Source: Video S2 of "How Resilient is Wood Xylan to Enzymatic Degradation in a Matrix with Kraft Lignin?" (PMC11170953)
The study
The authors build simplified plant cell wall films, a cellulose base layer spin-coated with birchwood xylan, pine kraft lignin or mixtures, and study the action of an endoxylanase (GH11, from Neocallimastix patriciarum) on them.

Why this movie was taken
To watch one film, probably xylan on cellulose without lignin, in phosphate buffer (pH 6) before and after enzyme is added during scanning; "+Xylanase" labels the enzyme. It is high-speed atomic force microscopy in tapping mode, one panel, no fluorescence. Colour is height, dark low to white high, 0-40 nm. Axes are in nm, field about 500 x 500 nm. Frames are typically about 12 s apart; the printed clock runs 0-772 s. The tip touches the surface, so scanning itself can disturb soft material.

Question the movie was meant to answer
Does the film surface change over time, before and after xylanase is added, and if so how and where?

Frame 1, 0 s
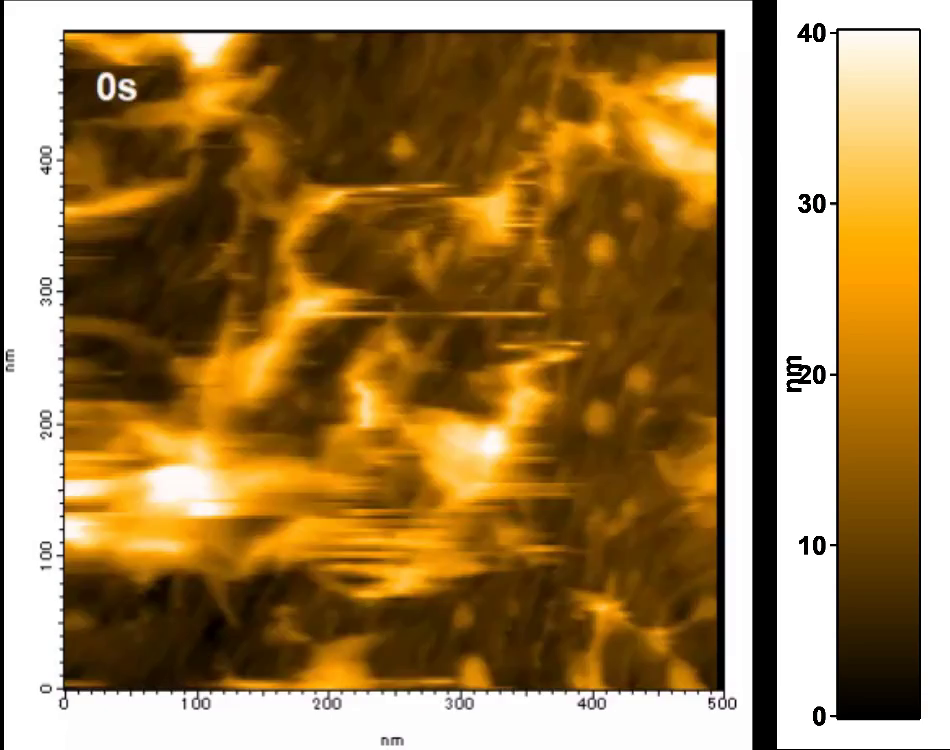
The film is a stripped-down plant cell wall: a cellulose base carrying hemicellulose, probably birchwood xylan without lignin, sitting in pH 6 buffer. In real secondary walls xylan coats cellulose microfibrils and helps tie them to lignin. Its backbone is β-1,4-linked xylose, in hardwoods decorated with methylglucuronic acid (acetyl groups are usually lost on alkaline extraction). A GH11 endoxylanase binds several xylose units in a narrow cleft and cuts within the chain, releasing short soluble oligosaccharides, while leaving cellulose essentially untouched. The experiment asks whether the surface erodes once that enzyme arrives, and where.

No enzyme label is shown yet, so this is the undigested starting state. The polymer on top has not formed an even coat: it is gathered into branching ridges and clumps, mostly about 20 to 40 nm high, probably aggregated, water-swollen xylan. Between them lies a lower floor of roughly 5 to 12 nm with a fine, slanted fibrous grain, probably the cellulose base, perhaps under a thin xylan layer, dotted with small round particles. Height alone cannot identify either polymer. The tallest clumps smear along the scan lines, suggesting soft, loosely anchored material that the tip drags, so movement or loss before enzyme addition must be the baseline for judging digestion.

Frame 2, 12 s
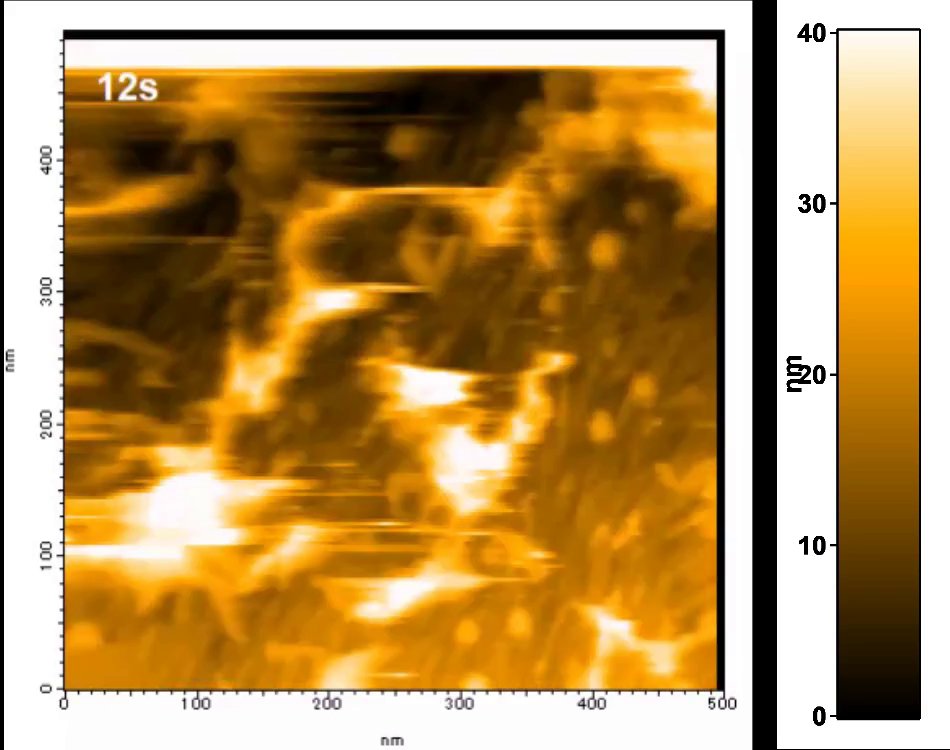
The loose upper polymer is already rearranging with no enzyme label shown, while the base beneath it holds still. The arched ridge, the large clump and most of the small round particles on the floor keep their places, so these parts are anchored on this timescale. Between the two main clumps, the smeared material has thinned and exposes more floor. The narrow ridge above the central clump has gone from its former place, and a broader, taller mass now stands about 50 nm to the side. Weakly bound, hydrated xylan was probably pushed or pulled by the tip and re-gathered. Spontaneous relaxation in buffer is possible, but hydrolysis is not needed to explain it.

The floor's apparent rise to about 20 nm nearest the large clump's lower side is probably a baseline shift, like the saturated band at the opposite edge: grain and particles rise together. It should not be read as swelling or deposition, and clump heights here cannot be compared directly with 0 s.

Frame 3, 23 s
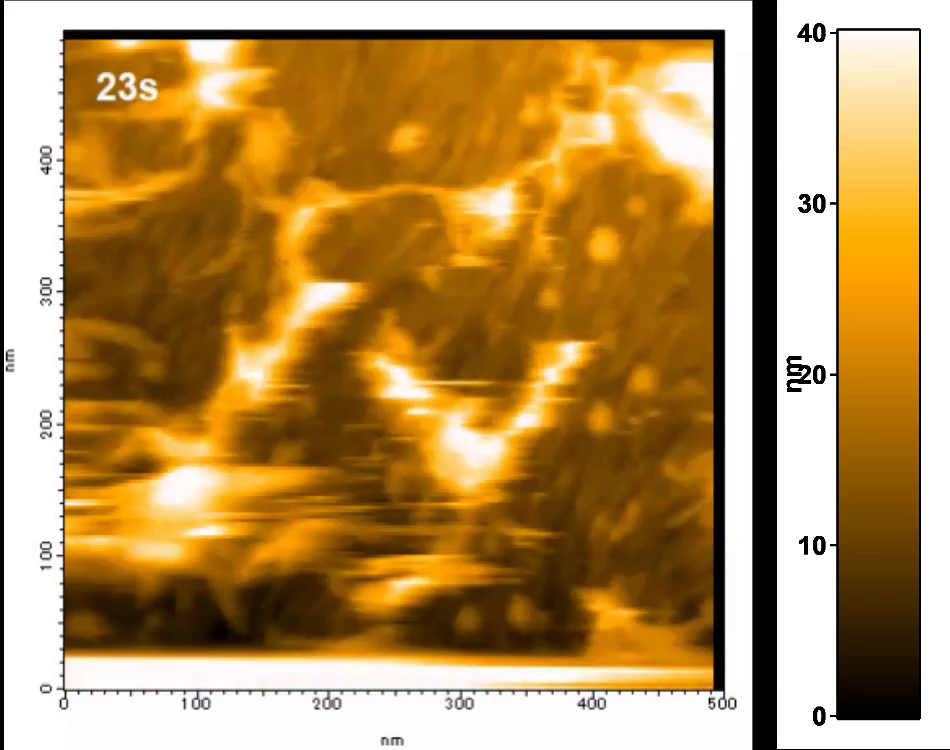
The loose polymer keeps shifting about its attachments, still with no enzyme label shown. The broad mass that appeared beside the central clump at 12 s has already gone, leaving a narrower slanting arm, while the opposite arm has become thicker and reaches slightly farther out. Together they make a V whose base has stayed put. This looks like swollen, probably xylan, aggregate pinned at its base with flexible free ends that the tip pushes around. Inside the arch, a small hooked strand has also disappeared, and a short spur now hangs from the nearby ridge; whether it is the same material cannot be told.

The arch and most round particles remain in place, so the anchored part of the film is intact. The floor beneath the lower clumps has dropped back to about 10 nm or less, supporting the baseline-shift reading at 12 s. The apparent lowering of those clumps is therefore not evidence of erosion.

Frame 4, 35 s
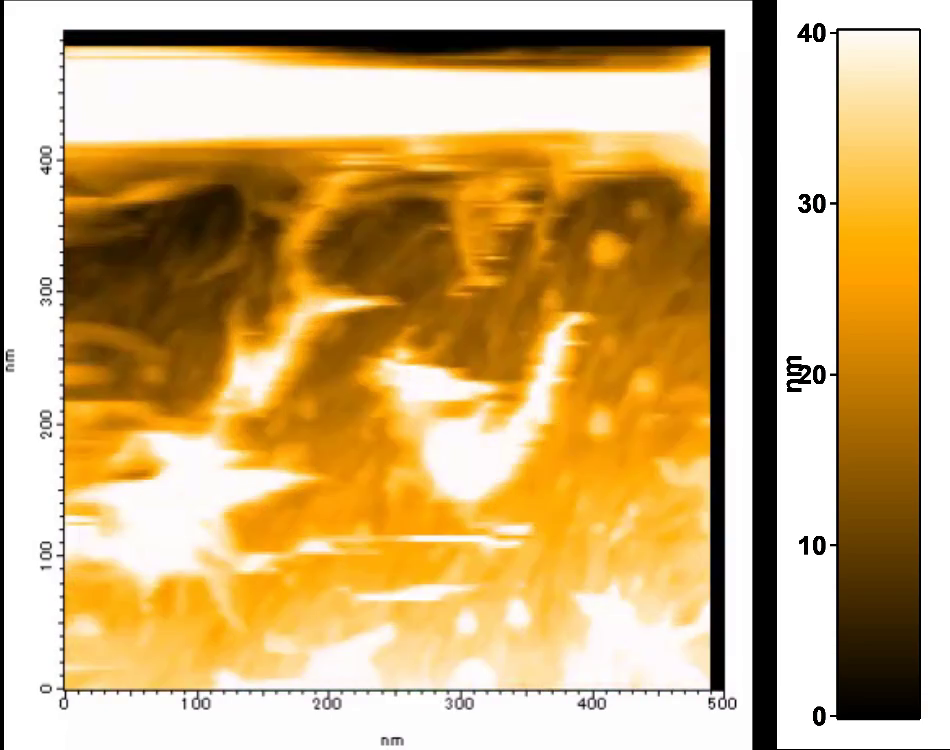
The loose polymer is still flexing on fixed anchor points, with no enzyme label shown. The V-shaped aggregate keeps its base, but one arm stands more upright and its free end reaches about 20 nm farther. The opposite arm now ends in a wedge drawn out along the scan direction, and the nearby ridge's tip is stretched the same way. That shared direction favours tip drag on soft, probably swollen xylan over spontaneous rearrangement. Some smeared material between the two main clumps has again cleared, exposing grain, so it was probably mobile strands rather than a settled layer.

The round particles keep their positions, so the base is still stable. Its apparent climb from about 10 to over 30 nm toward the lower edge is another baseline shift, because grain, particles and clumps rise together. The clumps' apparent swelling is therefore not growth. The masses along that edge are not new: they were visible at 12 s and only partly hidden at 23 s. The upper ridges are now masked by the saturated band, not lost.

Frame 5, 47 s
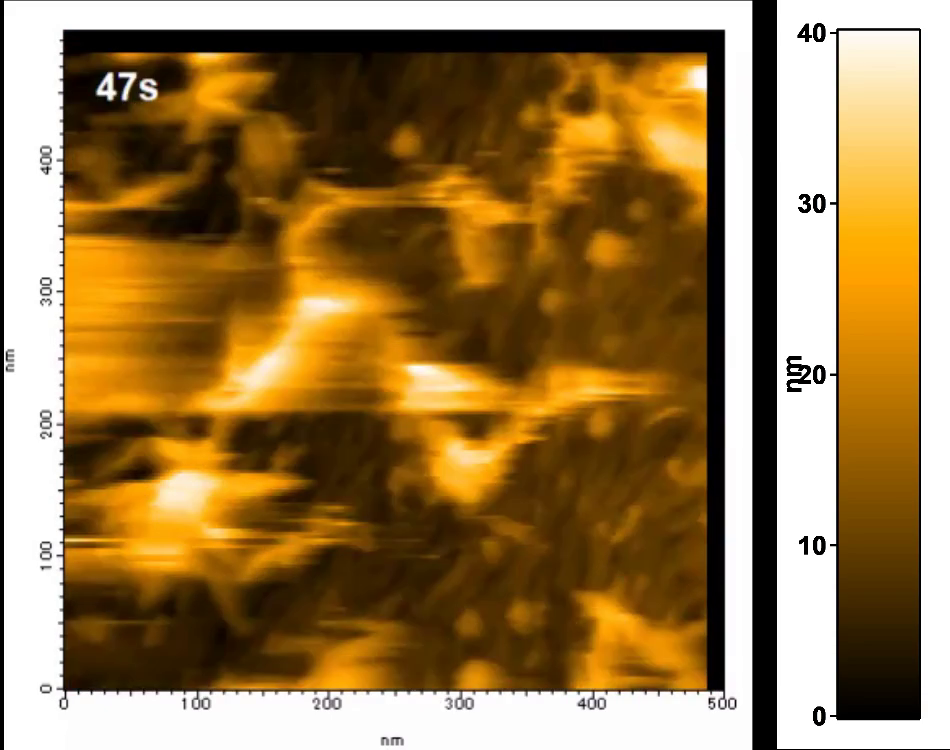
The pinned, probably xylan, aggregate has swung again with no enzyme label shown. The longer arm of the V stood upright at 35 s and now lies over along the scan direction, its tip about 60 nm farther out and 50 nm lower, while the base of the V stays put. An arm that bends this far in one frame yet stays attached suggests a swollen, flexible bundle held at one end, and its new alignment again fits tip drag.

A haze about 20 to 25 nm high now covers the floor beside the diagonal ridge and between that ridge and the V. It ends abruptly along one scan line, so it is probably a loose strand swept by the tip or a brief tracking fault, not newly deposited polymer.

The upper ridges are visible again, confirming that they were masked. Floor and clumps have dropped together as the baseline recovered, and the particles beside the V remain in place, so nothing here indicates erosion.

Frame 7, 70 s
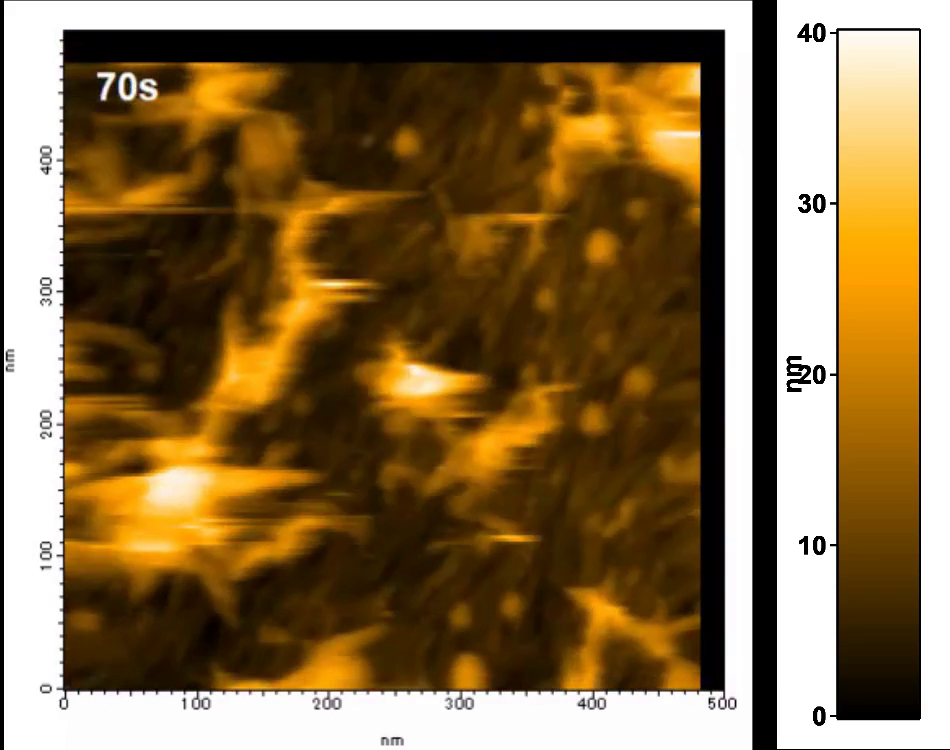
The loose upper polymer is now coming apart at points that had seemed anchored, still with no enzyme label shown. The V has split. Its lower vertex, about 35 nm high at 47 s, has lost most of its height, and a gap of bare floor separates a compact clump from the remaining slanted arm. This weakens my earlier view of a firmly pinned base. The arch's upper span has also thinned, then opened, and the spur beneath its far end is lower. The large clump stays near the top of the height scale, so a baseline shift alone cannot explain these losses. Repeated tip contact probably peeled or redistributed weakly held, swollen xylan, a loss that any later enzyme effect must exceed.

The haze has cleared to reveal intact grain, supporting a transient strand or tracking fault. A tall mass on the diagonal ridge came and went within this interval, probably another mobile strand. The round particles, including one uncovered where the long arm lay, hold their places, so the base remains stable.

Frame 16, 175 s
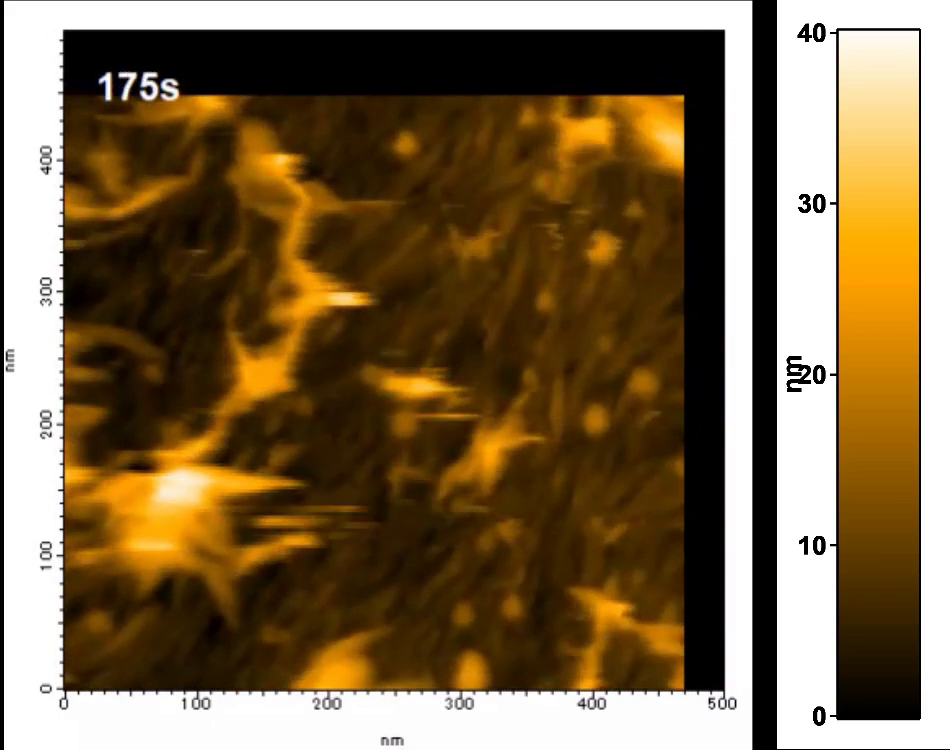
The loose upper polymer is now wearing down gradually, still with no enzyme label shown. The compact clump left by the split V stayed near the top of the height scale until about 129 s, then lowered and narrowed to roughly 30 nm, while the slanted arm shrank to a thin, star-shaped remnant. The arch's remaining side leg thinned and has almost gone by 175 s, uncovering fibrous grain. The large clump still peaks near 40 nm, so a falling baseline cannot explain these local losses, but it is not untouched: its footprint has shrunk by nearly a fifth as its fringe retracted. Weakly held, swollen xylan was probably scraped away or released into the buffer.

The diagonal ridge has also reorganised into narrow strands joining thicker nodes. Around 117 s its upper end turned from the scan direction toward the neighbouring plate-like patch and has kept that course, perhaps because a free strand re-adhered there. The round particles and base grain hold their places, so attrition is confined to the overlying aggregates. Any enzyme effect must therefore exceed an existing slow decline, not a steady baseline.

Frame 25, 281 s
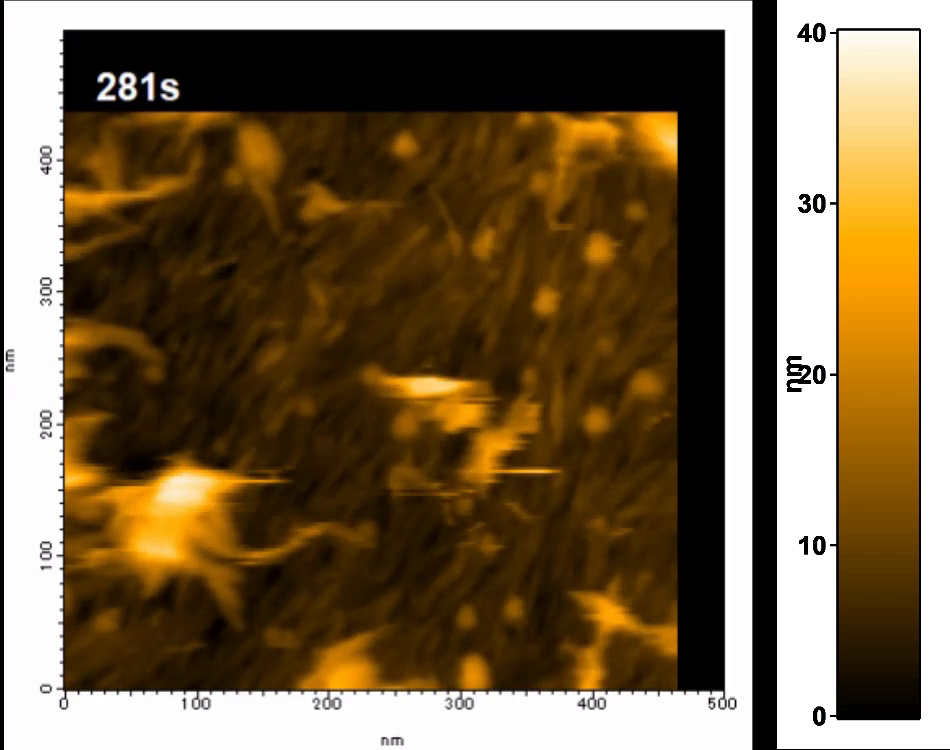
The loose upper polymer has now lost a whole strand network in two quick steps, still with no enzyme label shown. The diagonal ridge was continuous, though opening into thin loops, at 187 s. By 199 s its upper half had gone while the lower half still hung from the large clump; by 210 s that half had collapsed too, leaving scattered fragments over exposed fibrous grain. The last prominent node stayed until 257 s and was gone by 281 s; a streak beside it at 269 s suggests that the tip was dragging it. The large clump at the ridge's lower end stays near 40 nm, and neighbouring upper strands remain, so this is local detachment rather than general erosion or a baseline shift. Probably the ridge's far contact failed under tip drag and the joined, swollen xylan strands then peeled back toward the clump.

Some material may have re-adhered: by 199 s, as the upper half came away, the central clump had extended toward the slanted remnant, nearly bridging the gap left by the split V, though its source cannot be traced. The pre-enzyme baseline therefore includes sudden detachment as well as the slow decline I described at 175 s, so abrupt loss alone will not prove digestion. The cellulose-like grain remains intact.

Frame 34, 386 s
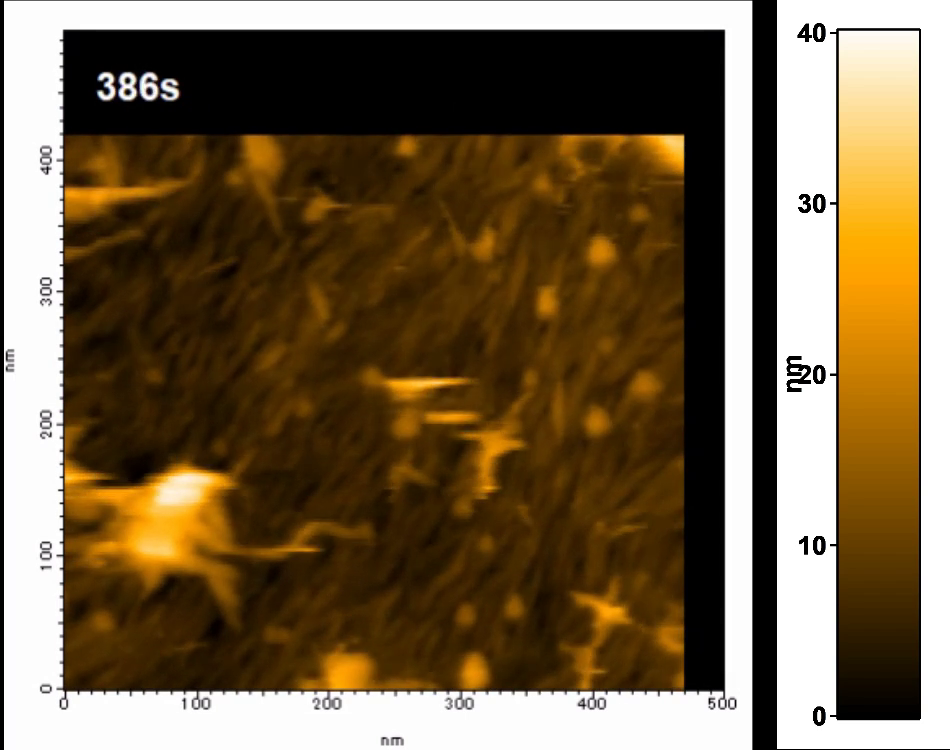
The loose upper polymer keeps wearing away in small steps, still with no enzyme label shown. The central clump's extension, which I suggested at 281 s might be re-adhered material, stayed broad until 316 s, then shrank by about 327 s to a thin streak along the scan direction. Any re-adhesion was therefore weak. The clump itself is now also a narrow streak, probably soft xylan that the tip drags. The curved strand above the large clump thinned and was gone by 374 s, while the upper loop and the branched fragment near the lower edge became sparser.

The large clump stays near 40 nm, though its fringe has retracted on one side. The slender wavy strand leaving it also persists, so attachment to the base probably matters more than thickness for survival. The round particles and newly exposed grain remain unchanged, so the cellulose-like floor shows no erosion. What is left is increasingly the better-held material, so pre-enzyme loss may slow as weak pieces run out.

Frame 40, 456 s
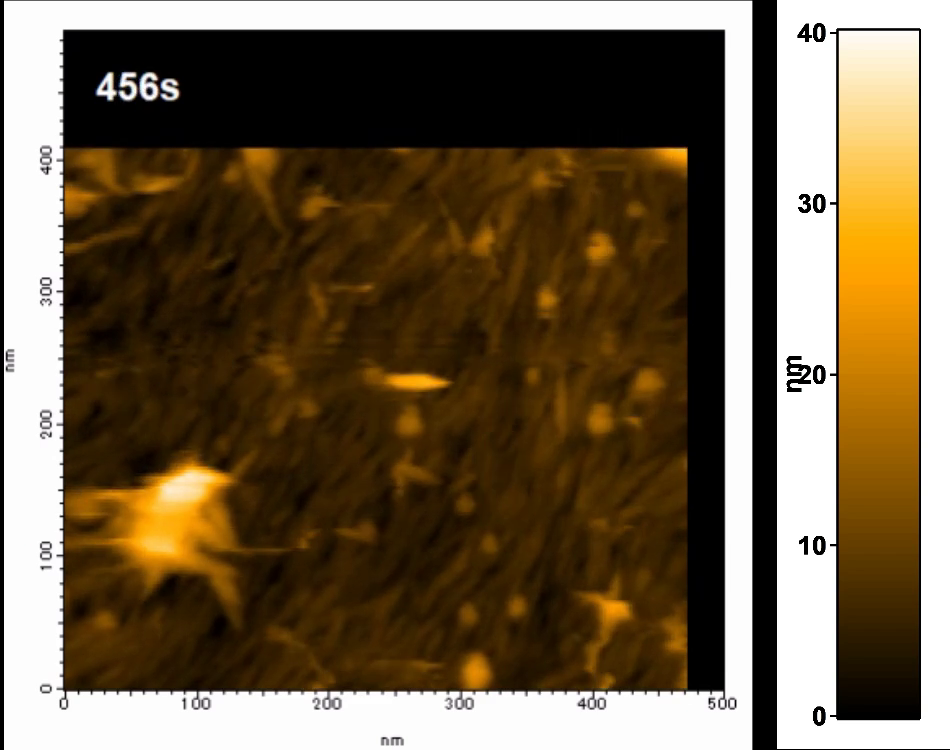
The overlying, probably xylan, aggregates are still detaching piece by piece, with no enzyme label shown. The broad rounded clump at the lower edge flattened by 409 s and had almost gone by 421 s, while the particle beside it kept its place. The star-shaped remnant of the V changed outline from scan to scan, then vanished between 444 and 456 s. Its ragged edge at 433 s suggests that the tip was displacing it between successive scan lines before it came free.

The wavy strand from the large clump thinned, then a gap opened along it by 433 s. Both ends remain, so the middle was probably less firmly held or was abraded through. That weakens my use of this strand at 386 s as an example of durable attachment, and the predicted slowing of loss is not evident. The large clump stays near 40 nm and the cellulose-like grain is unchanged, so wear remains confined to overlying material.

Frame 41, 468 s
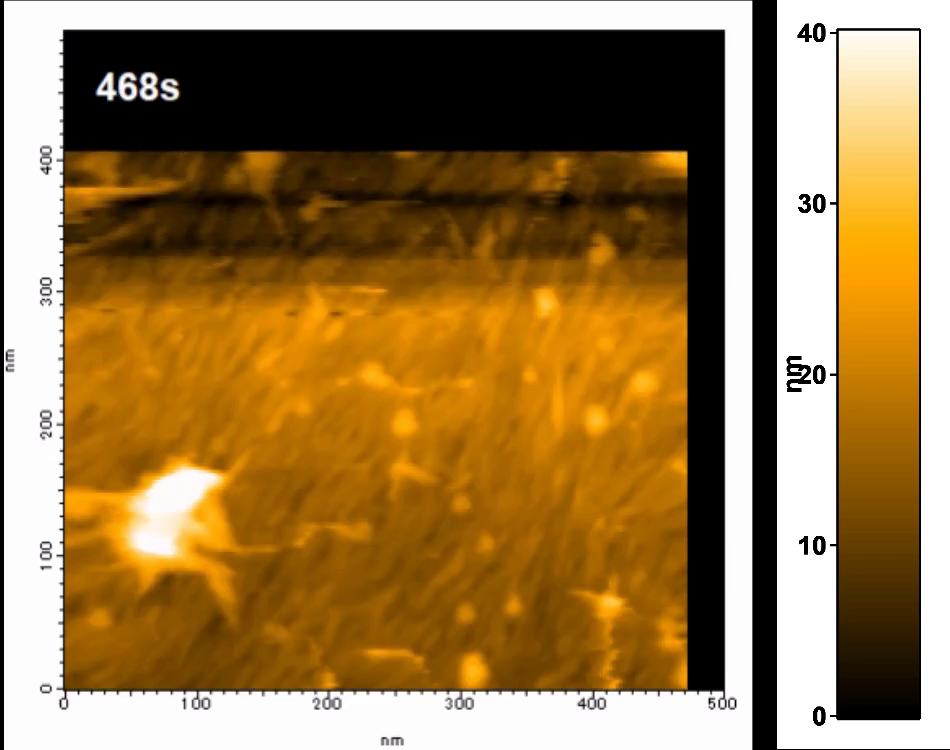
The last tall part of the central clump has come off or been flattened, still with no enzyme label shown. At 456 s it stood roughly 20 nm above the neighbouring floor; now only a thin, broken tail a few nanometres high runs from the small particle beside it, which stays put. Loosely held xylan was probably pulled away by the tip, leaving a few adhering strands.

The wavy strand from the large clump looks continuous again across its former gap. Its middle was therefore probably displaced or poorly tracked, not abraded through as I suggested at 456 s, although a mobile strand bridging the gap is also possible.

The floor's jump to about 20 nm begins along one scan line and lifts grain, particles and clump together, so it is a baseline shift, not swelling or enzyme binding. Liquid injection could disturb the probe this way, but nothing here confirms it. The grain and particles keep their pattern, so the cellulose-like base remains intact.

